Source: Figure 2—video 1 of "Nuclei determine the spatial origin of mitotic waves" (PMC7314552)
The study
The authors load cell-free cycling extract from Xenopus laevis eggs, which carries out cell cycle oscillations in vitro, into thin Teflon tubes. They film it by time-lapse microscopy to study how mitosis is coordinated in space. Extracts are usually supplemented with demembranated sperm nuclei, which bring centrioles that can give rise to centrosomes.

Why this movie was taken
Here purified DNA (about 10 ng/µl), which lacks centrosomes, was added to the extract. One tube, 200 µm wide, is shown lengthwise. Top: green fluorescence of GFP-NLS, green fluorescent protein with a nuclear localization signal; in this system it is imported into any nuclei present in interphase and is no longer localized when the nuclear envelope breaks down in mitosis. Bottom: what appears to be the matching bright-field view (not labelled). The round objects in the tube are not identified by the paper. 94 time points, about 9.5 min apart; the printed clock runs from 0 to 887.80 min. Scale bar 200 µm.

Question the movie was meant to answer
How does the GFP-NLS signal behave along the tube over time when the extract receives purified DNA without centrosomes?

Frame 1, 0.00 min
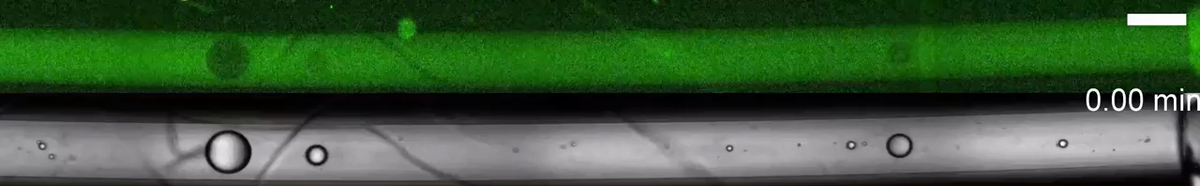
The tube holds undiluted frog egg cytoplasm that keeps its own cell cycle clock. In such extracts, newly made cyclin B activates Cdk1 and drives mitosis; Cdk1 then switches on APC/C, which destroys the cyclin and returns the cytoplasm to interphase. In interphase, the extract's histones, membranes and pore proteins can package added DNA into nuclei, and importins carry GFP-NLS through the pores. Envelope breakdown in mitosis releases it, so the reporter alternates between bright nuclei and an even haze. Along a tube, active Cdk1 can also spread by diffusion and feedback, so one region may trigger its neighbours. Sperm nuclei normally supply centrioles as well as chromatin; purified DNA tests whether nuclei form, cycle and coordinate mitosis without centrosomes.

At 0 min no nuclei have formed: GFP-NLS is spread through the cytoplasm along the whole tube, with only grain in the close-up and no local accumulation. That fits DNA not yet enclosed in import-competent envelopes, though a mitotic state would look the same. The round bodies with sharp bright-field edges are probably oil droplets or air bubbles rather than nuclei, since the largest excludes GFP-NLS. The one bright spot lies beyond the tube's edge, so it does not report import in the extract.

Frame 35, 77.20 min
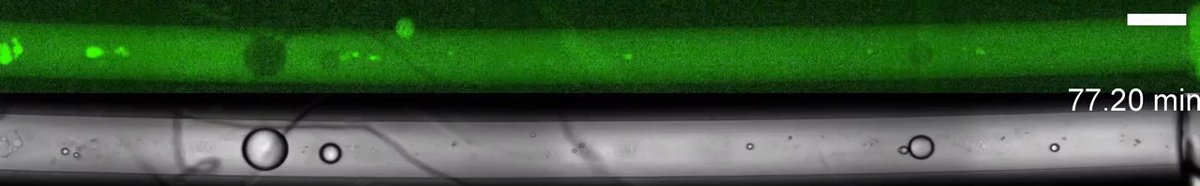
Purified DNA has become import-competent nuclei, and the extract has apparently gone through one interphase and mitosis into a second interphase, so cycling here does not need centrosomes. On the side of the largest droplet away from the visible tube end, GFP-NLS begins to gather in a faint spot by about 10 min, is concentrated by 19 min, and has dispersed by 29. Just past the droplet toward the visible end, small nuclei import at 19 to 29 min and are empty by 39. By then, nuclei mid-tube and near the visible tube end are importing; the latter lose their signal by 48 min and the mid-tube nucleus by 58 min. Such loss fits Cdk1-driven envelope breakdown, though drifting out of focus could hide a single nucleus.

Import resumes first on the side away from the visible end, at 58 min. By 77 min nuclei there are large, bright and clustered, while those farther along are small and faint, probably because they reformed later. The regions are therefore out of phase. That could reflect mitosis spreading or merely staggered local clocks; these few, sparse nuclei cannot distinguish them.

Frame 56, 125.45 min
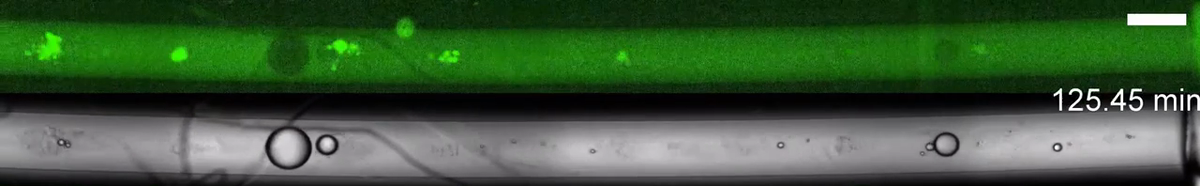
The extract completes a second mitosis and enters a third interphase without centrosomes, again in spatial order. Between 77 and 87 min, nuclei on both sides of the largest droplet lose GFP-NLS together, while those mid-tube and near the far droplet are still importing. The mid-tube nuclei and those nearest the tube's visible end release it by 96 min. One nucleus beside the far droplet holds it until then and loses it by 106 min. Several separate nuclei dispersing in sequence makes envelope breakdown more likely than loss of focus.

Import returns in nearly the same order: at the end farthest from the visible one and, faintly, just past the largest droplet at about 106 min, on both sides of that droplet by 116, and mid-tube and past the far droplet by 125. Groups therefore re-enter interphase about 48 min after they last did. Release is less regular: mid-tube, which emptied about 20 min after the small nuclei past the largest droplet in the first round, now trails them by only about 10, a difference of one sampling step. The late nucleus, flanked by earlier ones, suggests mitosis converging from both sides. Active Cdk1 spreading could explain this, but so could persistent offsets between local clocks.

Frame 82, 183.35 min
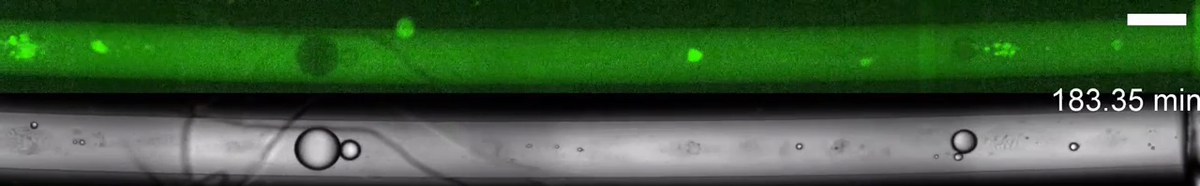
The extract completes a third mitosis and begins a fourth without centrosomes, and one region starts to lead. By 135 min, the nuclei just past the largest droplet on its visible-end side and those at the end farthest from the visible tube end have released GFP-NLS. The nucleus between those sites holds it until then and loses it by 145, again suggesting mitosis approaching from both sides. The mid-tube and visible-end nuclei release it together by 154 min, so mid-tube trails by about 20 min.

Import resumes past the largest droplet by 154 min, but mid-tube only by 174. At 183 min the nuclei past the droplet have dispersed again, about 48 min after their last mitosis, while all other groups are still importing, including the far-end group that previously matched them. This region now leads both ways, perhaps as an emerging pacemaker. Mid-tube and visible-end nuclei, about 1.5 mm apart, dispersed within one 10 min step, faster than the roughly 60 µm/min reported for mitotic trigger waves (PMC7755385), so similar local timing probably contributes there.

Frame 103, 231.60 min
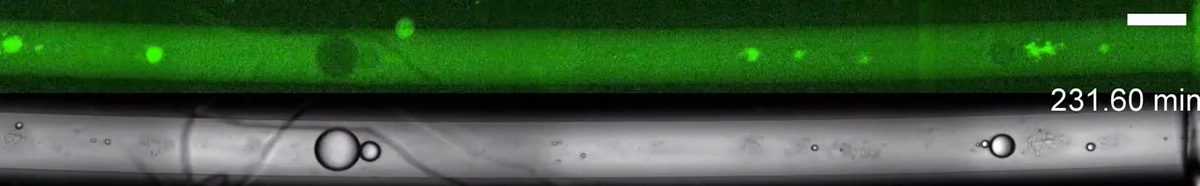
The whole tube completes a fourth mitosis without centrosomes, and the region beyond the largest droplet has already entered its fifth. Starting from that region, dispersed at 183 min, the far-end nuclei release GFP-NLS by 193 min. The mid-tube nucleus and the cluster past the far droplet release it by 203 min. The nucleus between those two stays brightest at 203 min and disperses by 212, so mitosis again closes in from both sides on the same late site.

Import returns in similar order: beyond the largest droplet by 203 min, at the far end by 212, and mid-tube and past the far droplet by 222. At 231 min the leading nuclei have dispersed again, a second 48 min cycle, while the rest import.

Mid-tube kept its roughly 20 min lag behind the leader; only the far end slipped. This repeated order supports a pacemaker sending out Cdk1 waves, probably with a second early site past the far droplet. Stable local offsets remain possible, and would explain why groups about 0.9 mm and 2 mm from the leaders empty in the same 10 min step.

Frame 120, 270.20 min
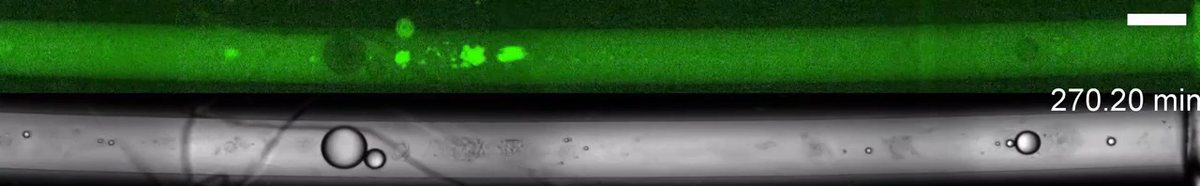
The rest of the tube follows the leading region into a fifth mitosis without centrosomes, while the leaders, already dispersed at 231 min, move on to a sixth interphase. At 241 min all the other groups are still importing. By 250 the far-end nuclei and their neighbour before the largest droplet have released GFP-NLS (the far-end group may partly have drifted out of view). The mid-tube nucleus and the cluster past the far droplet are caught dissolving into haloes of reporter, strong evidence of envelope breakdown rather than lost focus. The late nucleus between them, and one nearer the visible end, follow by 260, so mitosis again converges on the same site and also appears to run outward from the cluster.

The leaders resume import by 250 and are bright by 270, when only a faint nucleus on the other side of the largest droplet has joined them. Mid-tube again trails by about 20 min over roughly 1 mm, or about 50 µm/min, compatible with a Cdk1 trigger wave, although 10 min sampling leaves stable local offsets possible.

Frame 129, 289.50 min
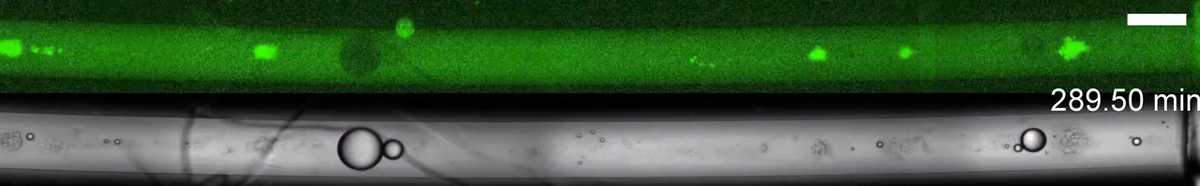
The leading region beyond the largest droplet enters a sixth mitosis without centrosomes, while the rest of the tube is in its sixth interphase. By 280 min the clusters farther from the droplet have broken open: one is a diffuse halo of GFP-NLS, as expected when Cdk1 dismantles the envelope, while the nucleus beside the droplet still holds its reporter. By 289 min that nucleus has emptied too, so mitosis appears to start in the clusters and move back toward the droplet. The leaders' dispersals at 183, 231 and about 280 min keep a steady 48 min period.

Elsewhere, import resumes by 280 min at the far end, mid-tube and past the far droplet. The late nucleus between the last two is only faint then and bright by 289, so its delay covers mitotic exit as well as entry. Tiny nuclei between the leaders and mid-tube still hold GFP-NLS at 289, as if mitosis had not reached them, though nuclei drifting along the tube blur positions. This favours a local pacemaker, but not conclusively.

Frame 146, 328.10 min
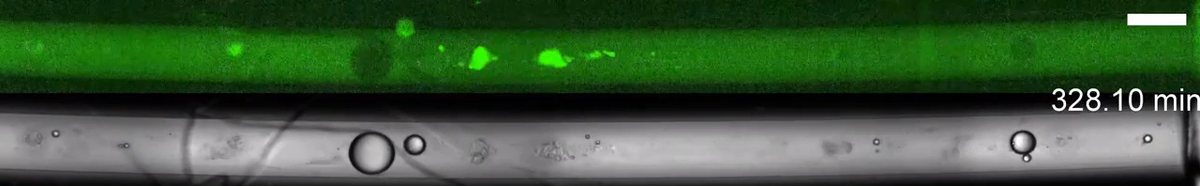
The tube's sixth mitosis, begun by the leaders at about 280 min, now appears to travel outward both ways without centrosomes, while the leaders enter a seventh interphase. By 299 min their nearest neighbours have released GFP-NLS: the nucleus across the largest droplet and the tiny nuclei before mid-tube. The far-end and mid-tube nuclei follow by 308, and the late nucleus and the cluster past the far droplet by 318. Import returns in the same direction, with the leaders glowing faintly at 308 and strongly at 328, when the nucleus across the largest droplet and, barely, the far end are only starting.

The far cluster lags the leaders by nearly 40 min over about 2 mm, or roughly 50 µm/min. Delay now grows with distance on each side, which strengthens the case for Cdk1 feedback relayed by diffusion. The two sides differ, however: the far end, about 1.6 mm from the leaders, opens before the late nucleus about 1.4 mm away on the other side. The far cluster no longer precedes the late nucleus, so my second early site was at most temporary. Its lag has also roughly doubled in one cycle, so slower local clocks may contribute too.

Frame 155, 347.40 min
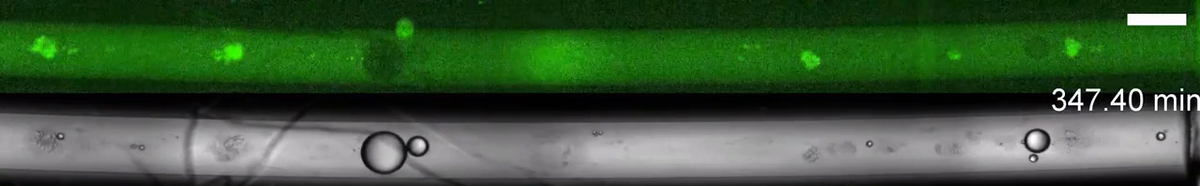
The leading nuclei enter a seventh mitosis without centrosomes, again ahead of the rest of the tube. Their two main clusters are still full of GFP-NLS at 337 min; by 347 they have been replaced by one broad halo of reporter, as expected if Cdk1 has opened their envelopes and the cargo is still diffusing away. About 58 to 67 min separate this dispersal from their last, so the steady 48 min period I described has lengthened, as commonly happens in ageing extracts.

Before opening, one cluster moved over 100 µm toward the other within 10 min, much farther than the nearby droplet drifted. Microtubule-based pulling or cytoplasmic flow could do this, but neither is visible.

Elsewhere, nuclei are still entering interphase: the far-end group is clearly importing by 337, mid-tube and past the far droplet faintly then and strongly by 347. The late nucleus between them is only faint, so a second early site past the far droplet remains possible, although its small size could also explain the weak signal.

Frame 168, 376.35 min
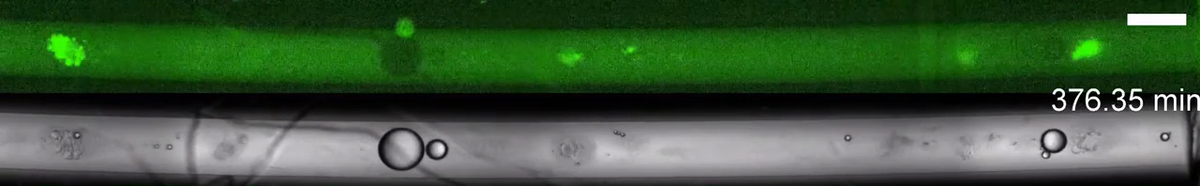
Mitosis again spreads outward from the leading region without centrosomes, and nuclei open in order of distance both ways. About 20 min after the leaders opened, the mid-tube nucleus, roughly 0.85 mm away, has lost GFP-NLS (by 366 min). By 376 the nucleus across the largest droplet (about 1.1 mm) has dispersed, while the late nucleus (about 1.4 mm) is dissolving into a halo. The far-end group and the cluster past the far droplet, each about 1.7 mm away, remain full. About 40 to 50 µm/min on both sides fits relayed Cdk1 activation. Because the late nucleus opens before that cluster, a second early site there, which I left open, now looks unlikely.

Meanwhile the leaders begin re-importing by 376. The nucleus across the droplet took about 77 min between dispersals, mid-tube about 58, so cycles lengthen unevenly. At the far end, a small nucleus approaches and apparently joins the cluster, through attraction or flow that cannot be distinguished here.

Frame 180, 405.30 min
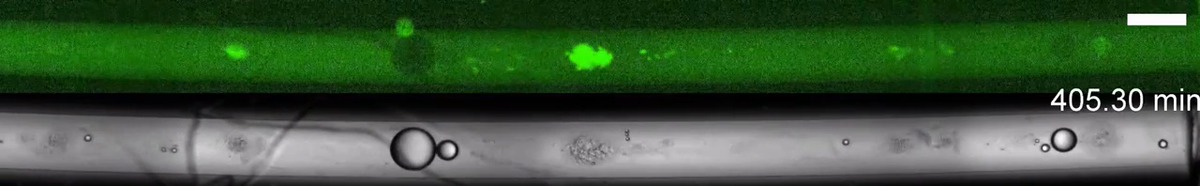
The seventh mitosis reaches both outer regions without centrosomes, and the return to interphase then spreads outward too. By 386 min the far-end group, the late nucleus and the cluster past the far droplet have all released GFP-NLS, leaving only a broad raised haze at the far end. The two outermost groups, each about 1.7 mm from the leaders, thus open within the same 10 min step, up to 39 min after them. That symmetry fits Cdk1 activation relayed at roughly 45 µm/min from one pacemaker. Import then returns across the largest droplet and mid-tube by 395, and faintly past the far droplet by 405, while the far end has barely begun.

The leaders, still full 58 min after their last dispersal, gather into one mass. Two groups about 200 µm apart at 376 converge from opposite sides and touch by 405. One moves against the slight droplet drift, so bulk flow alone cannot explain it; motor-driven transport on microtubules formed without centrosomes probably contributes, though no microtubules are visible.

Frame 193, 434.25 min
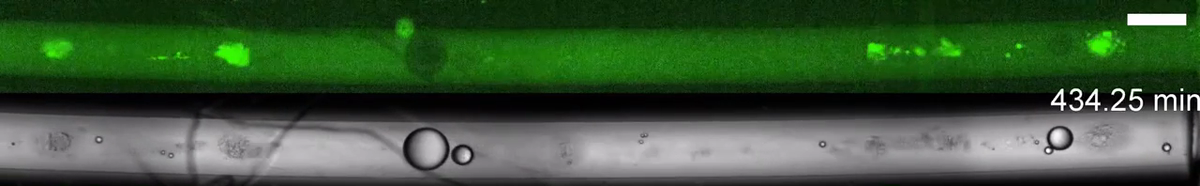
The leading nuclei enter an eighth mitosis without centrosomes, while the outer regions are still filling in interphase. Having gathered into one mass, the leaders become more compact and stay full of GFP-NLS to 415 min; by 424 the mass has given way to a broad haze that evens out by 434. The granular nuclear texture in bright field largely vanishes in the same step, which supports real envelope breakdown rather than drift out of focus. About 77 min separate this dispersal from the last, against 58 to 67 before, so the pacemaker itself is slowing, perhaps as ATP or cyclin synthesis declines.

Scattered tiny nuclei between the leaders and mid-tube still hold faint reporter at 424 but are hardly detectable by 434, possibly the outgoing Cdk1 front, though they are dim and mobile. Beyond them, the mid-tube nuclei, the late site and both outer groups keep importing and brighten, so the lag persists. The nearest mid-tube nuclei also shift several tens of micrometres toward the leaders, through transport or flow.

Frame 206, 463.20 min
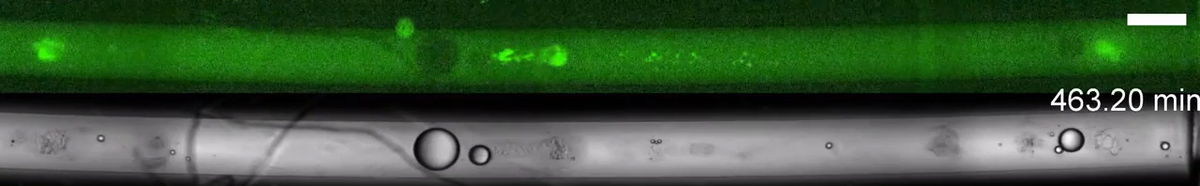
The eighth mitosis sweeps outward from the leaders without centrosomes, now passing through a row of nuclei in sequence. The nearest mid-tube nuclei and those across the largest droplet, each about 1.1 mm from where the leaders opened, release GFP-NLS by 443 min. The outer mid-tube nuclei follow by 453, and by 463 the small late-site nuclei have emptied while the cluster past the far droplet, about 1.8 mm away, dissolves into a halo. This order, at about 40 to 50 µm/min, fits relayed Cdk1 activation. The far-end group, at nearly the same distance on the other side, still holds its reporter, so any difference between the two sides is small.

The leaders re-import by 443, followed by tiny neighbours by 463, so mitotic exit travels outward too.

In bright field, opened nuclei apparently leave compact remnants that shift 200 to 300 µm outward on both sides, far more than the droplets drift. Cytoskeletal pulling or local flow accompanying mitosis could carry them, but neither is visible.

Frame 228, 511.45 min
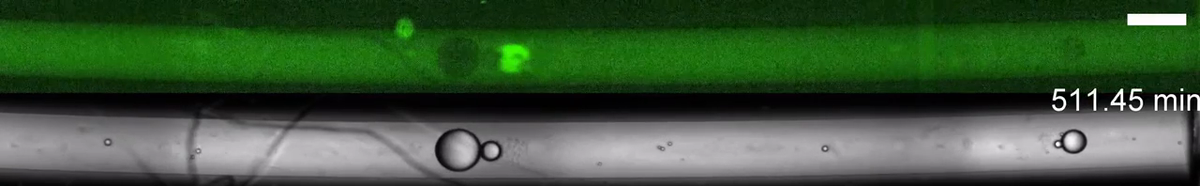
The eighth mitosis finishes at both ends without centrosomes, but the orderly cycle then falters. The far-end group releases GFP-NLS by 472 min, and the outer nuclei show no clear re-import by 511, longer than the usual return of about 20 to 30 min. Mid-tube nuclei import only weakly, at 472 to 482, then empty by 492.

The leaders fill into two masses by 482. The one away from the droplet fades at 492 and is gone by 501, which would fit a ninth mitosis after 67 to 77 min. Its droplet-side neighbour, only about 100 µm away, stays full and nearly unchanged to 511. A Cdk1 wave at 45 µm/min should cross that gap in about 3 min, so this nucleus is probably refractory or arrested.

The nearer tiny nuclei also empty by 492 and the next group by 501, after mid-tube, so simple outward order is lost. Prolonged mitosis, exhaustion, or apoptotic leakage in ageing extract could explain the missing nuclei; the reporter cannot separate these.

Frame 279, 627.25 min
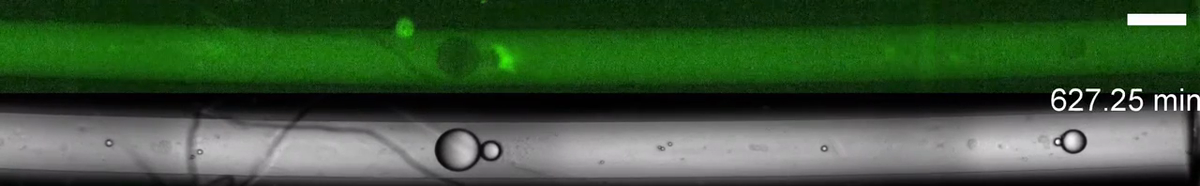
The extract has stopped cycling visibly: for 116 min, longer than any cycle before, no region completes an import-and-release round and no mitosis sweeps the tube. The leading nuclei's last remnant beside the droplet neither opens into a halo nor refills. It fills in slightly by 530 min, then loses its side away from the droplet between 540 and 550, and its upper part by 569. The remaining block with a thin arm dims and narrows only slowly to 627.

The remnant loses about 60% of its signal piecemeal over some 50 min, unlike Cdk1-driven breakdown, which previously emptied whole clusters within about 10 min and would cross 90 µm in about 2. The remnant is therefore probably arrested and shrinking as its envelope fails. Ageing egg extracts can activate caspases, which would fit, but energy depletion or aggregation could also explain it.

GFP-NLS also creeps up in a few nucleus-sized patches near where mid-tube nuclei and those across the largest droplet last stood. They emerge around 500 to 520 min, and level off by about 560 to 590 at only some 5 to 10% above the haze. Feeble import into damaged nuclei would fit, so the cytoplasm there is not necessarily stuck in mitosis, but reporter binding to exposed chromatin could look the same.

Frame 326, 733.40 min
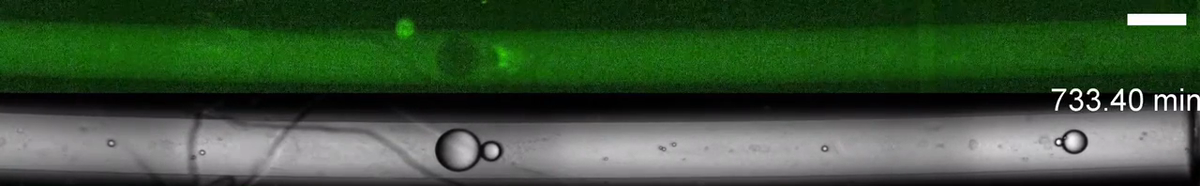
The extract stays arrested: for another 106 min, longer than even its slowest cycles, no nucleus fills and empties and no mitosis crosses the tube. The last remnant beside the largest droplet neither imports nor bursts. Its block and thin arm keep roughly their shape and place while the GFP-NLS in them fades by about half, leaving a small, dim patch by 733 min. This slow decline fits leakage from a failing envelope or reporter slowly leaving aggregated chromatin. Bleaching contributes only part, since the bright spot outside the tube dims by about 5% and the general haze by about 10% over the same time.

The faint patches mid-tube and across the largest droplet neither brighten nor empty, and those mid-tube are barely detectable by 733. Any weak import there has therefore stalled, and trapped reporter explains them equally well. Without working nuclei, the reporter cannot show whether Cdk1 is stuck high or low, or still oscillates unseen. Energy depletion or caspase activation remains plausible. The droplets barely move, so flow has not carried cycling nuclei out of view.

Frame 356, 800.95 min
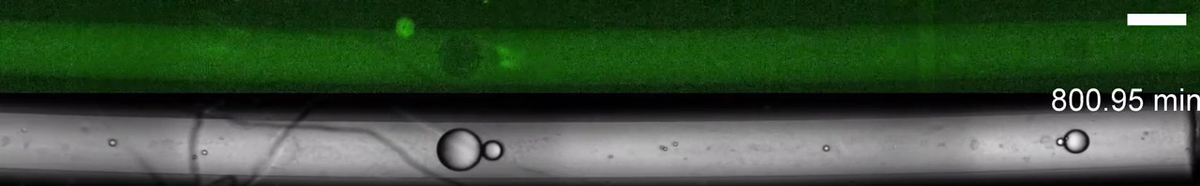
The extract shows no sign of recovery: over these 68 min no nucleus fills with GFP-NLS, none bursts, and no mitosis crosses the tube. About 300 min have now passed since the last nuclei emptied, roughly four of even the slowest cycles, so this looks like a lasting arrest rather than one very long cell cycle.

The remnant beside the largest droplet stays in place and keeps its small, irregular outline while its reporter slowly dims. A persistent shape with falling signal suggests GFP-NLS trapped in collapsed chromatin or membrane rather than a nucleus still importing, although bleaching probably adds to the fade. The faint patches toward the visible end show no sustained gain, which further weakens my earlier idea of import there. Bright-field particles and droplets hardly move, so the cytoplasm shows no large-scale transport either. Energy depletion or apoptotic breakdown could both leave it this way; this reporter cannot tell which.

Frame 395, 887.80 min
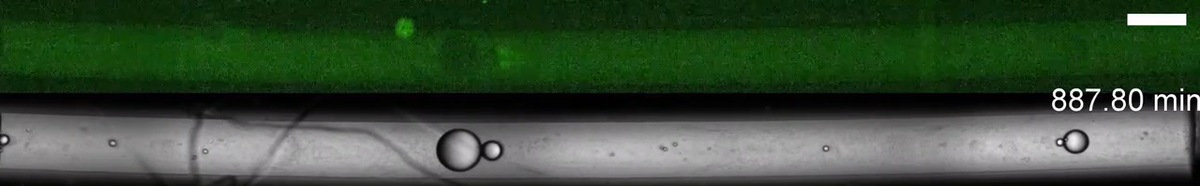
The extract stays arrested to the end of the recording: in these last 87 min no nucleus imports GFP-NLS, none opens, and no mitosis passes. The remnant beside the largest droplet keeps its place and fades to a barely raised patch, probably through leakage from collapsed chromatin or membrane plus bleaching, since the haze dims too. A small droplet edges into view at the far end while the others stay put, so any movement there is slight and local. Energy depletion and apoptotic breakdown remain equally possible.

Across the movie, purified DNA formed nuclei that went through about eight rounds of import and release, slowing from 48 to nearly 80 min before failing around 500 min. Later rounds spread both ways from one leading region at roughly 45 µm/min, compatible with relayed Cdk1 activation. Centrosomes are therefore not required for such spatial order here, although Cdk1 was never measured and graded local clocks could contribute.

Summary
Cell-free frog egg cytoplasm keeps its own clock: cyclin B–Cdk1 drives mitosis, then APC/C destroys the cyclin and restores interphase. GFP-NLS reports this by filling nuclei and dispersing when envelopes open. At 0 min the reporter was spread evenly. The purified DNA began forming importing nuclei within about 10–20 min, and the leading region, just past the largest droplet on its visible-end side, completed about eight rounds of import and release without added centrosomes. It first released by 39 min, cycled every 48 min until about 280, then slowed to nearly 80 min by 424. From roughly 183 min it led most of the tube, but until about 260 min groups 1 and 2 mm away often opened in the same 10 min step. By 280–318, 347–386 and 424–472 min, release reached progressively more distant nuclei on each side, at roughly 40–50 µm/min, with import usually returning in similar order. Cdk1 activation relayed by diffusion and feedback would explain this, but Cdk1 was not measured. Order failed around 482–511 min. One nuclear mass then faded piecemeal, and no further cycle was visible through 887.80 min.

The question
GFP-NLS repeatedly concentrates in scattered nuclei and disperses again, in a spatial order rather than all at once, until about 500 min. At 231.60 min the leaders are empty while other nuclei are full. At 376.35 the leaders barely re-import, the late nucleus is a fading halo and both outer groups remain full; these empty by 386. The 424–472 min frames repeat the outward sequence. The movie clearly shows that nuclei cycle with spatial order without added centrosomes. In other extracts too, centrosome-free nuclei made from phage DNA act as sources of mitotic waves (PMC7755385). This movie only partly shows true mitotic waves: nuclei are few and mobile, sampling is about 9.5 min, and graded local clocks could look similar. One tube without a matched sperm-nuclei control cannot measure what centrosomes might add.

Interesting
1. What sets the order seems to change. In rounds three and five larger nuclei or clusters tended to open earlier, whatever their distance; in rounds six to eight delay rose with distance from the leaders (rank correlation 0.84–0.99). Nuclei may concentrate cell cycle regulators and set local clocks, which waves from the fastest site later override. Confidence is low, with about six groups per round. Placing DNA at chosen positions and doses, with a Cdk1 sensor and import inhibition, would test this.

2. Nuclei gathered during interphase: two leading groups about 200 µm apart met between 376 and 405 min, one moving against droplet drift. Motors on acentrosomal microtubules could pull them. The movement is clear, the mechanism a guess. Labelled tubulin, tracer beads, nocodazole and dynein inhibition would separate transport from flow.

3. Cycles lengthened, then failed unevenly: at 501 min one leading mass was gone while its neighbour, about 100 µm away, stayed full. It could be refractory, arrested or apoptotic. Failure is clear, its cause uncertain. Cdk1 and caspase sensors, a caspase inhibitor and added energy mix would discriminate; dimmer illumination would test for light damage.

